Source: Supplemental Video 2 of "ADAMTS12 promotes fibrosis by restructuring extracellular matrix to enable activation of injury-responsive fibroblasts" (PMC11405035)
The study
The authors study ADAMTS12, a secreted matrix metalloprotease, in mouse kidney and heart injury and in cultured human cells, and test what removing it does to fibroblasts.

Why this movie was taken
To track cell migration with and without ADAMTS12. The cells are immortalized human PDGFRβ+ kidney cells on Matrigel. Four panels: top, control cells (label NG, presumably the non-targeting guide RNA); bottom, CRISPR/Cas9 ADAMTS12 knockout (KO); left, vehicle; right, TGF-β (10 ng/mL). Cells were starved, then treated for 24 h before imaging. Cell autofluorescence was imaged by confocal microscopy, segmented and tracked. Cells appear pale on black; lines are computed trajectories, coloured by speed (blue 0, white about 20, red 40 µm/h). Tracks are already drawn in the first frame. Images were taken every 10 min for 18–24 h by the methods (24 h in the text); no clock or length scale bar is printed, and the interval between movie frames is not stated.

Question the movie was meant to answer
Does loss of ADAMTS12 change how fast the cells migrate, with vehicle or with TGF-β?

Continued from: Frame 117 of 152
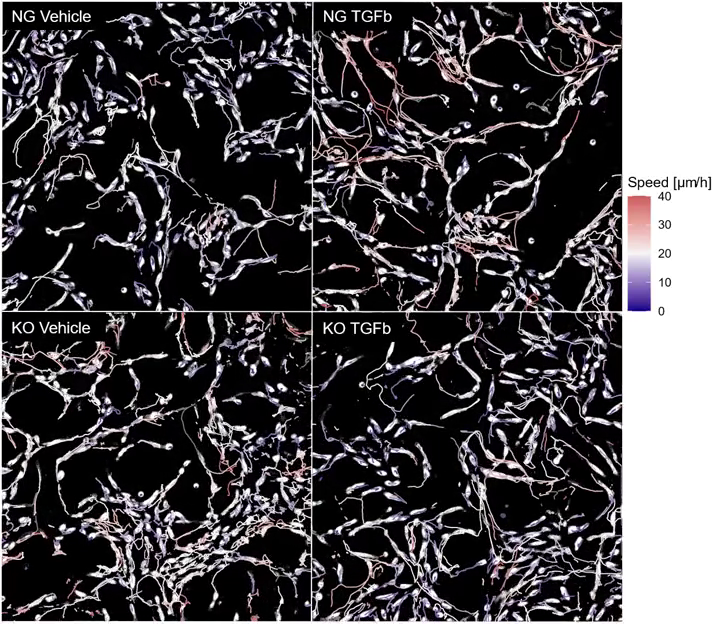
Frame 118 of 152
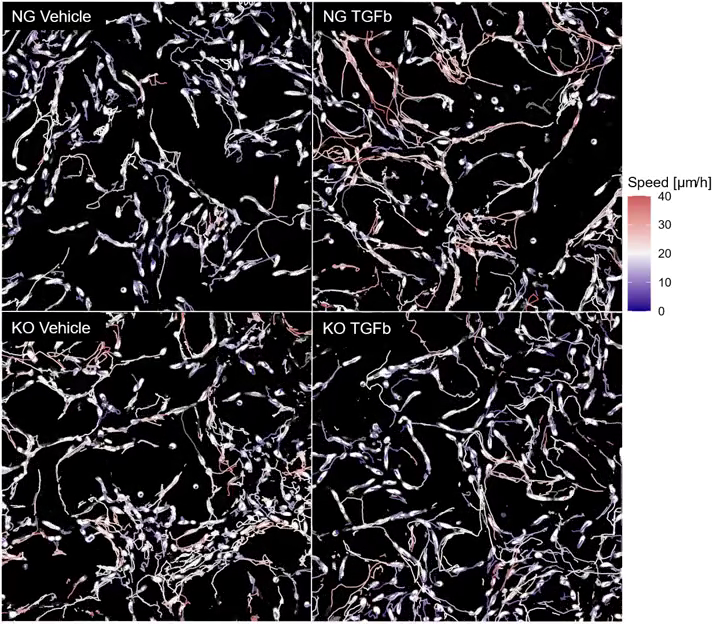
The cells in all four cultures change position at once between two neighbouring frames. Crawling cannot explain this: at 40 µm/h a cell would cover about 7 µm in 10 min, yet many bodies are replaced by others a cell length or more away. The fixed round cells in the knockout vehicle gap keep their places, so stage drift is not the cause either; the movie has jumped in time.

It has restarted, for the cells return to their opening positions. In the TGF-β-treated knockout, the bridge that had parted is whole, its descending strand is refilled, and the bowed link is back. In knockout vehicle, the two cells at the tip of the chain are a single spindle again, which no biology could do. The first pass at 10 min per frame then lasts about 19 h, within the stated 18–24 h, which supports that interval.

Comparing the last and first states of that pass shows appreciable cell redistribution along durable paths. The cultures also began with similar activity and ended far apart: control vehicle had slowed most, TGF-β-treated knockouts next, and TGF-β-treated controls and knockout vehicle least.

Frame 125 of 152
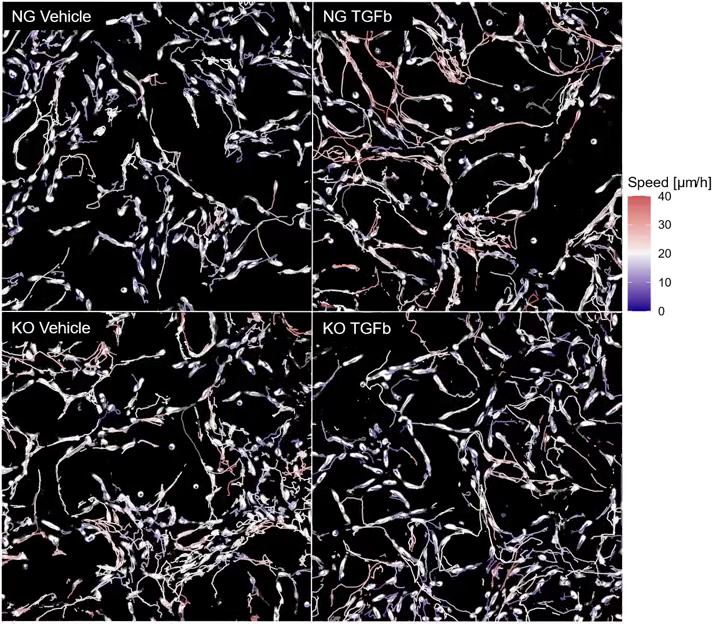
Cells in the TGF-β-treated knockout pull one slender link taut until it gives way. The bowed lower side of a small loop on the right first straightens upward over a few frames, then thins in the middle while its ends contract into compact, bright bodies; the path just above stays populated. Probably actomyosin tension outdid an end adhesion or a tip-to-tip contact, although thinning below the segmentation threshold could look the same.

Elsewhere, spindles creep by a cell length or less, the isolated round cells stay fixed and the large gaps persist. This is gradual movement again, not another jump. The same link straightened and thinned in the same order in the opening frames, which confirms the restart. These cells are therefore in their first 70 minutes of imaging again, adding no independent evidence on speed with or without ADAMTS12.

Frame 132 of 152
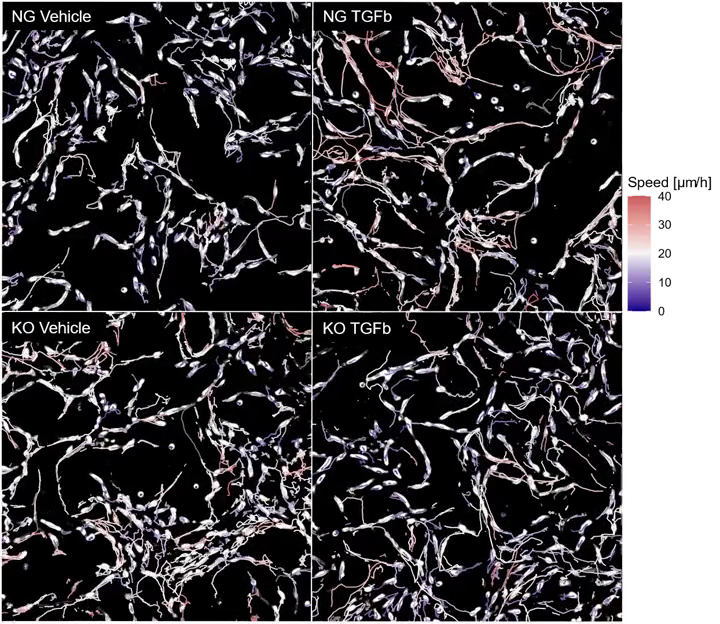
Cells in all four cultures are again creeping along established paths, mostly by a cell length or less. In the TGF-β-treated knockout, the two ends of the thinned link extend toward each other and nearly meet, so the break is temporary; protrusions probably reuse the same matrix path. In the control vehicle culture, a spindle above the central branched strand slides down its track toward the branch, leaving the upper track bare. This fits guided crawling, probably helped by aligned matrix. The lone spindle nearby makes little progress, and the crowded patch keeps its cells despite faster tracks.

The compact bright form below the upper-left crowd changes outline but stays put, over a tightly knotted track. It is probably a cell reshaping in place, with its tangled track adding to the bright outline.

Under TGF-β, most control and knockout cells stay on their strands, and the isolated round cells remain fixed. Because the movie has restarted, these are the same opening hours, not new evidence about speed.

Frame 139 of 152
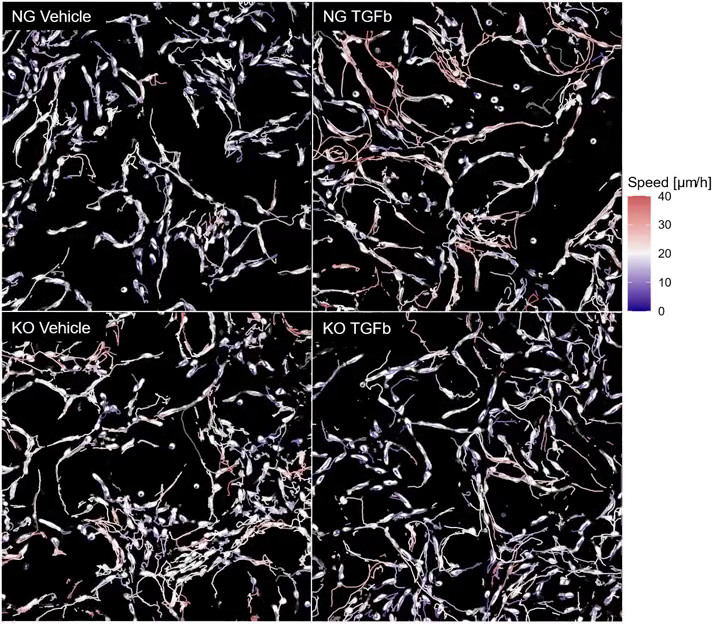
Control vehicle cells are joining into a chain: along the curved row, neighbouring spindles slide and stretch until separate bodies form a nearly continuous arc. The closure is gradual, with each cell moving less than its own length, so small shifts by several cells are enough to close the gaps. Tip-to-tip adhesion and matrix pulled taut between cells probably draw them into line. The lone spindle beside them barely moves, and the compact bright cell below the upper-left crowd only changes outline in place.

The same arc closed at this stage of the first pass (frames 15 to 22), 117 frames earlier, as a restart requires. It is therefore the same event seen twice, not evidence that chains form repeatedly.

In the TGF-β-treated knockout, cells on the descending strand shift along it, leaving its upper part thinner, while TGF-β control strands stay whole. These early hours, before the cultures diverge, give no clear ranking of speed with or without ADAMTS12.

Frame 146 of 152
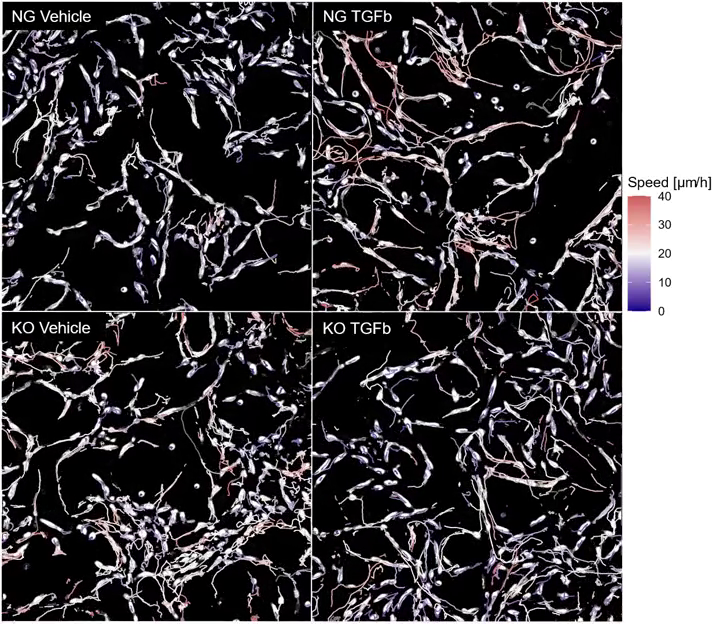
Cells in the TGF-β-treated knockout lose the tip-to-tip link in the bridge between two branch points. This is the same break seen in frames 22 to 29 of the first pass, so it confirms the replay and adds no independent example. The replay does show its tempo: the bridge stays continuous for the first few frames, then a gap opens within about two frames (some 20 min at the inferred interval) and persists. A step like this suits a stretched contact or rear adhesion failing and actomyosin recoiling the tail better than a cell simply crawling away, although a thin tail falling below the segmentation threshold could also look sudden.

Knockout cells farther right fill more of the strand with faster tracks, so crawling along it continues despite the break. In control vehicle, the newly closed arc holds with small shifts; round cells in the gaps stay fixed. As in the first pass, the bodies at this early stage do not show an effect of losing ADAMTS12 on speed.

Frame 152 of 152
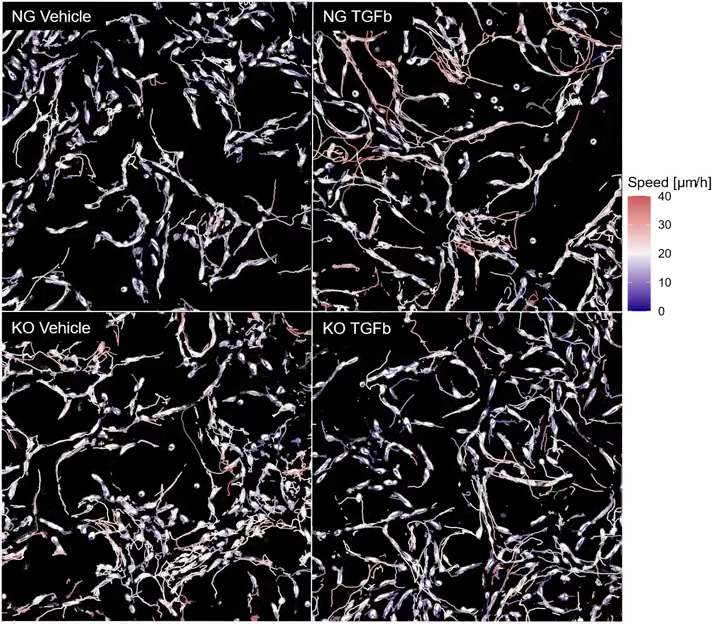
Cells in all four cultures change little over this last hour (at the inferred interval), shifting slightly along intact strands. In control vehicle, the closed arc and the central branched strand hold and the lone spindle barely moves, so contacts or aligned matrix can keep a chain in register while its cells stay active. In the TGF-β-treated knockout, bodies still line the faster strand. This stretch replays frames 29 to 35, so it adds no new evidence.

Overall, the cells can spread, form chains and crawl without ADAMTS12. Tracks and late body motion from the first pass agree: under TGF-β, knockout cells move less than controls, whereas under vehicle they move more than controls. The bodies differ little at first; control vehicle and TGF-β-treated knockouts then slow much more than the other two. This suggests that ADAMTS12 helps TGF-β to sustain motility and is not needed for basal crawling, probably through matrix grip or signals. One field per condition, with uneven crowding, cannot establish that; it needs replicate speed measurements.

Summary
PDGFRβ+ kidney mesenchymal cells crawl on Matrigel as elongated spindles, probably by actin protrusion, integrin grip and actomyosin retraction. After 24 h of treatment, all four cultures already form strands around cell-free gaps (frame 1). Times below assume 10 min per movie frame.

Cells slide along these strands, and the main strands and gaps persist while individual links break and re-form. In the TGF-β-treated knockout, a bowed link pulls taut and thins, then nearly rejoins (frames 2–15), and a bridge parts (frames 25–26). A control vehicle row closes into an arc (frames 15–22) that opens again by frame 54. Some cells travel far: one TGF-β-treated knockout cell rounds a strand's end (frames 37–63), and TGF-β control cells advance along their strands (frames 54–95). Two cells probably divide, one in control vehicle (frames 40–45) and one at the tip of a knockout vehicle chain (frames 102–111).

At frame 118 the cells return to their opening positions, and frame 152 matches frame 35. The movie covers about 19 h once, then replays its opening hours.

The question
Yes for these fields, in opposite directions with and without TGF-β. Clearly fast tracks make up about 15% of track area in TGF-β controls and 2% in TGF-β-treated knockouts, but 7% in knockout vehicle and under 1% in control vehicle. Body motion agrees, though only with time. Early on, control vehicle cells are at least as active as TGF-β controls. By the last five hours, motion has fallen to about 43% of its early level in control vehicle and 60% in TGF-β-treated knockouts, but only to 76% in TGF-β controls and 81% in knockout vehicle. TGF-β controls then move about 1.5 times as much as TGF-β-treated knockouts, and knockout vehicle about 1.7 times as much as control vehicle.

ADAMTS12 therefore probably helps TGF-β sustain migration and is not required for basal crawling. One field per condition, uneven crowding and a single knockout population leave the effect unproven; frames 118–152 add no new data.

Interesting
First, TGF-β seems to act in controls by preventing a slow-down rather than by speeding cells from the start of imaging. I am confident that the cultures diverge (compare frames 2–29 with 83–117) but unsure why; depleted medium, growing contact or matrix deposition could each slow cells. Refreshing the medium, and speed against time in density-matched replicates, would test it.

Second, the main strands outlast the positions of the cells on them (compare frames 1, 37 and 83). Pulled or deposited matrix may store the paths. I am confident of the persistence but unsure of the cause. Imaging laminin and collagen, removing the cells and reseeding would test whether the paths guide newcomers.

Third, TGF-β-treated knockouts move less than vehicle knockouts, the reverse of the controls. Without ADAMTS12, TGF-β-induced matrix might hold cells too firmly. My confidence in the difference is moderate and in the cause low. Rescue with active or catalytically dead ADAMTS12, and traction or adhesion measurements, would test it.

